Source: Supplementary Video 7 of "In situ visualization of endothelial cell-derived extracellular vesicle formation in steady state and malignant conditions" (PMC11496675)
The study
The authors use two-photon intravital microscopy of the calvarium (skull) bone marrow in living, anaesthetised mice to ask whether and how endothelial cells release large extracellular vesicles (EVs, membrane-bound particles of about 1 µm or more), and what happens to such particles, in healthy mice and in mice with blood cancers.

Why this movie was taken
It belongs to the healthy, steady-state part of the study. The mouse is Flk1-GFP: GFP (green) is expressed under control of Vegfr2/Flk1 and marks the endothelial cells lining the marrow blood vessels; the authors treat small, separate, strongly GFP-positive particles as endothelial cell-derived. Only the green channel is shown, in a single panel, as a maximum intensity projection; bone and other cells are not labelled here. The printed clock runs from 0.00 to 113.71 min. Scale bar 50 µm.

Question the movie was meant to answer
How do endothelial cells and any small GFP-positive particles behave in and around the marrow vessels over about two hours, and where are such particles found relative to the endothelium?

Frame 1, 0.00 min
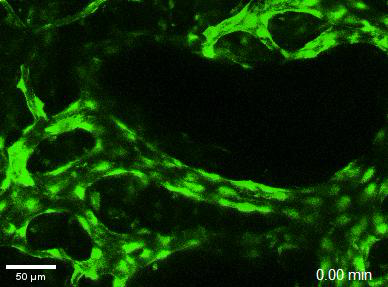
The endothelium of the skull marrow forms a branching network of vessels, probably mostly sinusoids: wide, thin-walled channels that, as other work shows, carry slow flow and let blood cells pass between marrow and circulation. Flk1-driven GFP reports cells with an active Vegfr2 promoter, and these flattened cells join along the vessel walls and loop around unlabelled islands. The islands are probably haematopoietic tissue or bone, although blood is also unlabelled, so some dark spaces could be lumen.

At the start the endothelium looks intact. Elongated cells lie along the long vessel bordering the largest dark area, as expected for endothelium aligned with the vessel axis. Brighter oval bodies, roughly 10 µm or more across, dot a dimmer sheet and are probably the thick nuclear regions of cells whose margins are very thin. Signal also differs between cells, through GFP level, thickness or depth.

The experiment asks whether this resting lining releases large vesicles and where they go. A few small, faint specks sit beside the walls and within the islands, but one projected frame cannot separate free particles from thin processes, vessel pieces cut by the imaged volume or autofluorescent cells. Persistence, movement or detachment over time will be the test.

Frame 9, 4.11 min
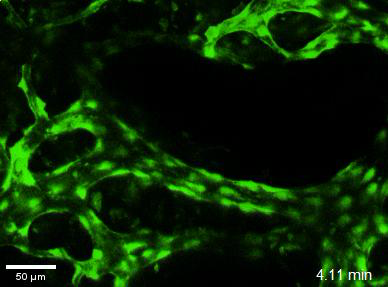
The resting endothelium holds its architecture over these four minutes. The same cells keep their neighbours along the long vessel and around the islands, and no wall opens, retracts or visibly sheds a fragment. The small offset shared by the whole network is probably tissue or animal drift rather than migration, and the slightly smoother texture reflects acquisition.

The authors label as an EV one faint speck at the edge of the largest dark area, about 40 µm from the nearest strongly GFP-positive wall. A weak signal is still there at 4.11 min, though blurrier, so the particle has probably stayed nearly in place. A particle free in flowing blood would be expected to leave within seconds, so this hints at one that is lodged in tissue or stuck to a wall. However, dim haze around it could be a deeper vessel, so distance from bright endothelium does not prove it is extravascular. Its formation was not seen, and its endothelial origin rests on GFP alone.

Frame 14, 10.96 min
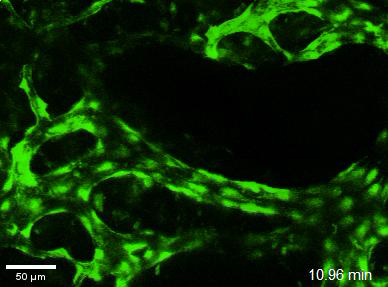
The endothelium keeps a stable lining through nearly eleven minutes. The cells along the long vessel and around the islands keep their order and contacts, and no protrusion can be followed to the point of pinching off. This fits a resting endothelium whose junctions and cytoskeleton hold cell shape steady, though neither is labelled.

Two islands beside the branching vessels each hold a faint, compact speck a short distance from the wall. Both were already there within the first two minutes and stay within about 2 µm through 10.96 min, although one drops out of view at times. Their persistence argues against random noise, and their fixed positions suggest particles or cell parts held in tissue or on a wall rather than carried by blood. They are not evidence of release, because no wall is seen making them. Weak signal also persists at the edge of the largest dark area, where the labelled EV lies, but remains too faint to establish origin or compartment.

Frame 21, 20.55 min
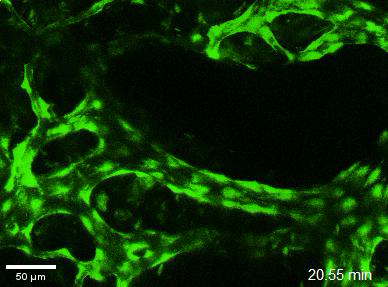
The endothelium still behaves as a resting lining: over these ten minutes its cells keep their neighbours along the long vessel and around the islands, and none can be seen budding or detaching.

The faint GFP-positive signal at the labelled EV site begins to change. Until about 15 min it is one compact spot at the edge of the largest dark area. By 20.55 min it has stretched, and its brightest part lies about 5 µm farther along that edge, toward the long vessel, while a dimmer patch stays behind. A particle may be starting to creep along the edge of a dim, probably deeper vessel, so the retention I inferred earlier was probably not permanent. The signal is close to background, and a change in depth could also alter its outline.

In the island just below the long vessel, an oval body and a fainter, partly ring-like body keep their places. Both are roughly 10–15 µm across, so they are more likely whole cells or pieces of endothelium than single vesicles. They look clearer by 20.55 min, but the signal rises by a similar amount elsewhere, so new GFP production is unlikely.

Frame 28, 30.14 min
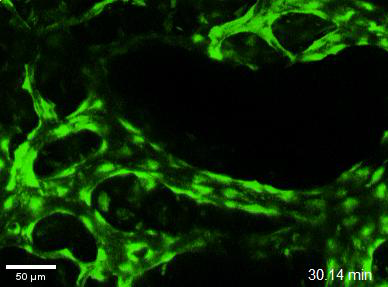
The resting endothelium keeps its organisation past 30 min: cells hold their neighbours along the long vessel and around the islands, and no budding or detachment can be followed. Small unequal changes in clarity between neighbouring cells fit a slight tilt or depth shift better than altered Flk1-GFP production.

Two small bodies do appear to move. At the edge of the largest dark area, faint signal that had begun to stretch from the labelled EV site reaches about 13 µm from it by 23–27 min, closer to the long vessel, while a dim patch stays at the original site. This fits a particle creeping slowly along the edge, although the signal fades at times and the link is uncertain. Near the end of the upper vessel, a compact body about 7 by 5 µm wanders, shifting roughly 8 µm between 24.66 and 26.03 min while its neighbours stay put. It is probably a small motile cell or a large vesicle carried by one, and autofluorescence could also explain its signal.

The oval and ring-like bodies in the island below the long vessel stay in place, fitting resident cells such as macrophages, or fixed endothelium. A ring about 10 µm across at the far left is probably a small vessel in cross-section.

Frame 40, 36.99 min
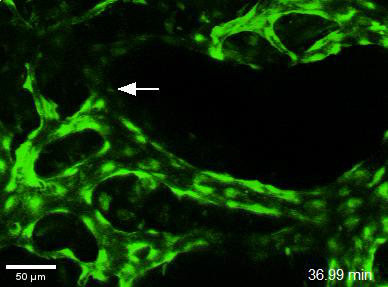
A single faint particle now moves beside a resting endothelium. A compact speck is distinct at 31.51 min, about 15 µm from the EV site labelled at the start, and lies at nearly the same place at 34.25 min, when the authors mark "EV trafficking". By 36.99 min it has moved about 12 µm along the edge of the largest dark area, toward the long vessel. Neighbouring endothelial cells keep their order, and a dim patch at the original EV site stays put, so drift cannot explain the movement. That patch also means the particle either left it or was never part of it.

At about 4–6 µm/min, the particle is far too slow to be riding free in marrow blood, which flows at about 0.2 mm/s in sinusoids [PMC7156750]. It could be diffusing in tissue fluid, creeping along the wall of the dim vessel that borders this edge, or being carried by an unlabelled crawling cell; marrow B-lineage cells average about 4 µm/min [PMC11466647]. Its signal is close to background and is lost at 32.88 min, so the track has gaps.

No wall is seen releasing this particle, so its endothelial source remains unproven.

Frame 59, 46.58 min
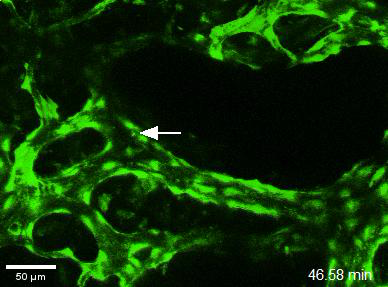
A single labelled particle, if the authors' track follows one object throughout, has travelled from the edge of the largest dark area to the left end of the long vessel while the endothelium stayed in place. It covers about 50 µm in 9.6 min: slowly until 42.47 min, at about 2–3 µm/min, then at roughly 13 µm/min toward and along the wall, and it nearly stops by 46.58 min. In the fast stretch it overlaps a spindle-shaped endothelial cell and cannot be resolved at 43.84 min, so that link rests on the authors' marking. A compact bright speck then lies between two spindle-shaped cells.

Such a sustained, mostly one-way path makes diffusion, which I allowed earlier, less likely for a micrometre-sized particle in tissue. Transport by an unlabelled crawling leukocyte, or creeping along a wall in slow flow, fits better. The pause may mean contact or adhesion, but overlap in the projection could look the same; neither uptake nor crossing of the wall is shown. No cell visibly buds or retracts along the route.

Elsewhere the endothelium is not wholly still. A small unlabelled opening in the endothelial sheet near the lower islands, a slit at the start, widens: its dark area grows from about 90 to 130 µm² between 38.36 and 43.84 min, while a larger island nearby keeps its size. This could be local remodelling, or a slow change in the depth imaged.

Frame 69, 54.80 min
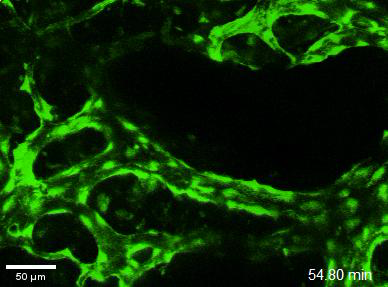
The labelled particle makes one more quick step, then is held loosely inside the outline of the long vessel while the endothelium around it keeps still. By 47.95 min it has moved about 12 µm (roughly 9 µm/min) from between the spindle-shaped cells of the outer wall toward a dim, rounded GFP-positive body, probably an endothelial nuclear region in the vessel's roof or floor. It is now a compact, bright spot, blurred to about 3.5 µm across. It touches the edge of that body at 49.32 min, draws back, and shifts by 1–3 µm between time points through 54.80 min, ending nearest the spindle cell.

Stop-and-go movement followed by jitter in a small area fits a particle that is tethered, or carried by an unlabelled leukocyte that has paused. A particle loose in flowing blood should be swept away. Position inside the lumen, attachment outside the wall and uptake by a moving cell would look alike in this projection.

From 52.06 min a second speck grows clearer under the outer wall, and by 54.80 min it is distinct about 9 µm from the particle. It lies where a thin GFP-positive line had met the spindle cell at 45–47 min, so it is probably part of an endothelial margin, though another particle is possible. No splitting or budding is seen.

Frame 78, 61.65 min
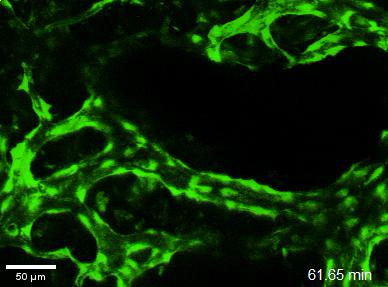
The labelled particle comes up against an endothelial cell. Between 54.80 and 61.65 min the compact spot can be followed without a gap as it creeps about 5 µm from near the dim rounded body to the underside of a spindle-shaped cell of the outer wall. At 58.91 min the authors mark this as "EV - endothelial cell interaction", and the arrow points at that spot. The surrounding endothelial cells keep their places.

The second speck under the same cell stays where it was, so the two draw together, from about 9 to 5 µm apart, and are no longer clearly separate by 61.65 min. The speck that stays fixed is probably part of the cell's margin, and the one that moves is the particle.

The particle's arrival fits docking on the endothelial surface, perhaps through adhesion molecules, or the start of uptake. Overlap in the projection would look the same, since particle and cell carry the same label and depth is unknown. Internalisation is not shown, and no neighbouring cell visibly changes shape in response.

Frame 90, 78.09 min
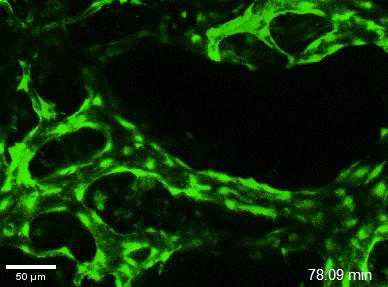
The particle stays close to its spindle-shaped endothelial cell for another 16 min while the lining remains stable. It is held loosely rather than firmly: the compact spot shifts by a few micrometres beneath the cell, and at 76.72 min it stands clear of it, about 5 µm from its 72.61 min position and toward the dim rounded body, before returning to the cell's underside by 78.09 min. Such movement relative to a still cell argues against a fixed process of that cell. It fits a particle tethered to, or repeatedly touching, the endothelial surface; contact with an unlabelled cell could do the same. Uptake is not shown.

Near the end of the upper vessel, the small wandering body is clearly in motion. It is already visible at 63.02 min, travels about 10 µm toward the vessel by 78.09 min, with one step of about 5 µm between 72.61 and 73.98 min, and becomes rounder and brighter, ending about 5 µm across. Its neighbours stay put. It is probably a small motile cell or a large vesicle carried by one; no wall is seen budding it off.

The oval body in the lower island has not moved, again fitting a resident cell or fixed endothelium.

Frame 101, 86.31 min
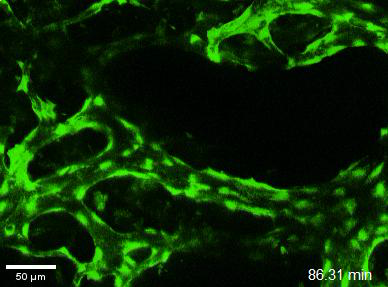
The endothelium remains in place, and the particle stays beneath its spindle-shaped cell. The authors mark "Interaction continued" at 78.09 min. The spot still shifts by 1–3 µm between time points, and by 86.31 min the cell's outline has become a longer arc whose GFP signal runs almost unbroken into the spot, where a narrow gap had separated them. The rounded endothelial body just beyond it brightens over the same period. About 27 min after the first interaction label, prolonged but loose adhesion remains the simplest reading. Joining could mean early uptake, but nearby nuclear bodies also change outline, so overlap as the imaged depth shifts would look the same; internalisation is not shown.

The small wandering body near the upper vessel's end leaves view. Brightest at 78.09 min, it falls to about a third of that signal by 79.46 min and is gone by 82.20 min, while a larger neighbour beside the vessel stays put. This fits a motile cell or vesicle moving out of the imaged depth, or into flow, better than tissue drift; lysis is possible but not shown.

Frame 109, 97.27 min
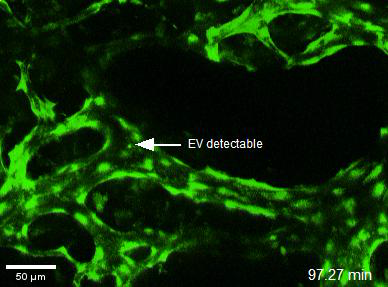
The endothelium stays in place, while the compact GFP-positive particle separates again from the spindle-shaped cell it had adjoined. Until about 92 min the spot still touches the end of that cell. By 93.16 min it lies roughly 5 µm farther in, within the outline of the long vessel, and by 95.90 min about 3 µm farther still, where the authors mark "EV detectable" at 97.27 min. Blurred to about 3.5–4.5 µm across, it keeps its peak brightness through the step, and no equally bright spot remains at the old site. Neighbouring nuclear bodies barely move, so drift does not explain it.

Because the same spot can be followed from one time point to the next, the particle was probably adhering reversibly and then came loose, and the early uptake I suggested at 86.31 min now looks less likely. Fresh budding from the spindle cell is also unlikely, since the spot was already beside it and no neck or pinching is seen. Carriage by an unlabelled cell that moved away would look the same. Staying near for minutes suggests that the particle is still held rather than free in flowing blood.

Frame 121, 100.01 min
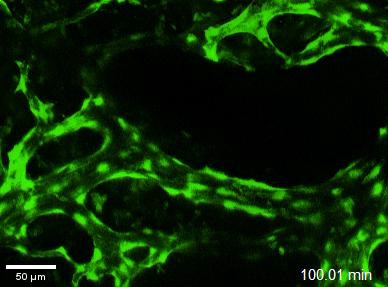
The endothelium stays in place while the compact GFP-positive particle within the outline of the long vessel disappears between two consecutive time points. It is distinct at 97.27 min, and by 98.64 min the authors mark it "no longer detectable". The neighbouring spindle-shaped cell and nuclear bodies remain, and no compact spot replaces it nearby by 100.01 min; only faint, diffuse signal lies near its former position.

Loss within 1.4 min, after minutes of staying close by, would fit a particle that let go of the wall and was swept off by blood. At sinusoidal speeds of about 0.2 mm/s [PMC7156750] it would cross this field in about 2 s and leave no visible path. That would require it to have been inside the lumen, which remains unproven. Fusion with or uptake by a GFP-positive cell could also hide it, as could its own move out of the imaged depth. A general focus change is a weaker explanation: the image is slightly smoother at 98.64 min, but the particle was bright in equally smooth images a few minutes earlier, and the surrounding endothelium changes no more than between other time points. Disappearance alone does not show its fate.

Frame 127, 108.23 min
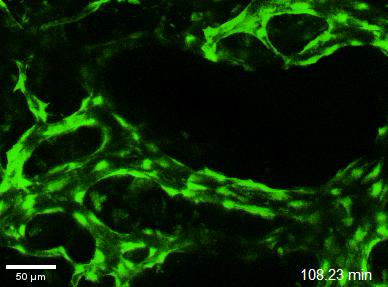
The endothelium remains a steady lining, and the compact particle lost at 98.64 min does not return near its former site through 108.23 min. Meanwhile the spindle-shaped cells at the left end of the long vessel, which looked separate at 100.01 min, gradually regain an almost unbroken outline as the thin GFP-positive margin between them becomes visible again. The separation was therefore probably a depth or resolution effect, not loss of contact.

With that wall clear again, a brief focus change becomes a weaker explanation for the missing particle, though it could lie just outside the imaged depth. Detachment into flow, or merging with a GFP-positive cell, both remain possible. No neighbouring cell visibly brightens or swells, but a particle of a few micrometres might add too little signal to notice.

The dim, irregular bodies in the lower island keep their places, fitting resident cells such as macrophages or fixed endothelial parts. No wall can be seen budding.

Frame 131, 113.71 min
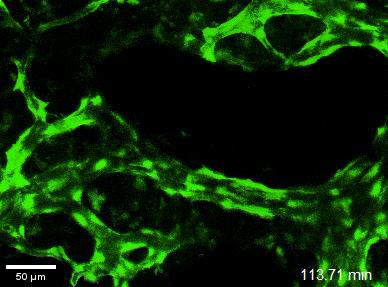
The endothelium holds steady until 112.34 min, then parts of its wall seem to vanish by 113.71 min: the thin arch closing the upper left island, the roof of the island below the long vessel, and the bodies of the spindle-shaped cells all fade together. Nearby nuclear bodies stay in place, and a thin vessel at the far upper left becomes clearer. Cells dying or retracting would not be expected to do this in 1.4 min across separate vessels, so the imaged depth has probably shifted.

The tracked particle does not reappear. The wall changed abruptly only now, not when the particle vanished at 98.64 min, so a sudden focus change still explains its loss poorly. Detachment into flow, uptake, and movement of the particle itself out of the imaged depth remain open.

The widened opening in the endothelial sheet near the lower islands is still there, about 24 by 15 µm, despite the depth change.

Over two hours, the lining shows no visible budding, while one small GFP-positive particle travels, touches and leaves endothelium, and disappears. Its source, compartment and fate remain unproven.

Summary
The skull marrow's endothelium forms branching vessels, probably mostly sinusoids, whose flattened Flk1-GFP cells enclose unlabelled tissue and lumen. Over 113.71 min this resting lining keeps its main layout and cell order, with no visible budding. The sudden fading of several walls at 113.71 min is best explained by a shift in imaged depth. One local change is gradual and lasting: an opening in the endothelial sheet near the lower islands widens.

Against this lining, faint signal at the EV site labelled at 0.00 min stays almost still until about 15 min, then stretches about 13 µm along the edge of the largest dark area by 23–27 min, leaving a dim patch behind. A compact speck moves on from there after 34.25 min, speeds up to about 13 µm/min after 42.47 min, and reaches the left end of the long vessel by 46.58–47.95 min. From 47.95 to 97.27 min one spot can be followed at every time point, always within about 10 µm. It comes up against a spindle-shaped endothelial cell (labelled interaction, 58.91 and 78.09 min), briefly stands clear at 76.72 min, separates at 93.16 min and is lost by 98.64 min. Carriage by an unlabelled leukocyte or creeping along a wall could explain its travel. Loose, reversible adhesion could explain its stay.

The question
The movie answers this partly. It clearly shows a largely stationary endothelium (compare 0.00, 54.80 and 97.27 min). It supports a small GFP-positive particle that moves slowly (34.25–47.95 min), stays close to endothelium for long periods (58.91–91.79 min), separates (93.16 min) and then disappears (98.64 min), with no matching focus change. In the projection, particles lie away from bright endothelium, against a wall and within a vessel's outline, but the single channel cannot say whether they are inside or outside the vessel. Identity is secure after 47.95 min; before that it is uncertain, because the speck is faint and is hidden by a cell at 43.84 min. No frame shows release, uptake, wall crossing or entry into flow, so endothelial origin and fate remain unproven.

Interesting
1. An opening among endothelial cells near the lower islands widens. It is a slit at 0.00 min, of roughly 110 µm² by 11 min, about 180 µm² (roughly 20 by 12 µm) at 54.80 min and about 250 µm² near the end, while a larger island keeps its size. Endothelium may be reshaping around a small tissue island, as intercapillary meshes do in zebrafish [PMC10706262], or the imaged depth may be changing slowly. Confidence in growth of the visible opening: high; in remodelling: low to moderate. Test: full z-stacks over time with a plasma dye.

2. The particle's fast run followed by a long stay with repeated contact suggests transport by a cell and weak or selective adhesion. Confidence: low to moderate. Test: label leukocytes and plasma, then block candidate adhesion molecules such as VCAM-1.

3. A compact body about 7 by 5 µm wanders near the end of the upper vessel from 0.00 min, rounds up and brightens at 78.09 min, and is gone by 82.20 min. It may be a small motile cell that is autofluorescent or has taken up endothelial GFP, or a large EV being carried. Confidence that it moves: high; its identity is uncertain. Test: leukocyte labelling and spectral imaging.

4. Dim oval or irregular bodies hold their places in the island below the long vessel. They could be resident macrophages that took up endothelial GFP, autofluorescent cells, or fixed endothelium. Confidence that they are stationary is high; their identity is uncertain. Test: macrophage labelling, GFP-negative littermates and spectral imaging.

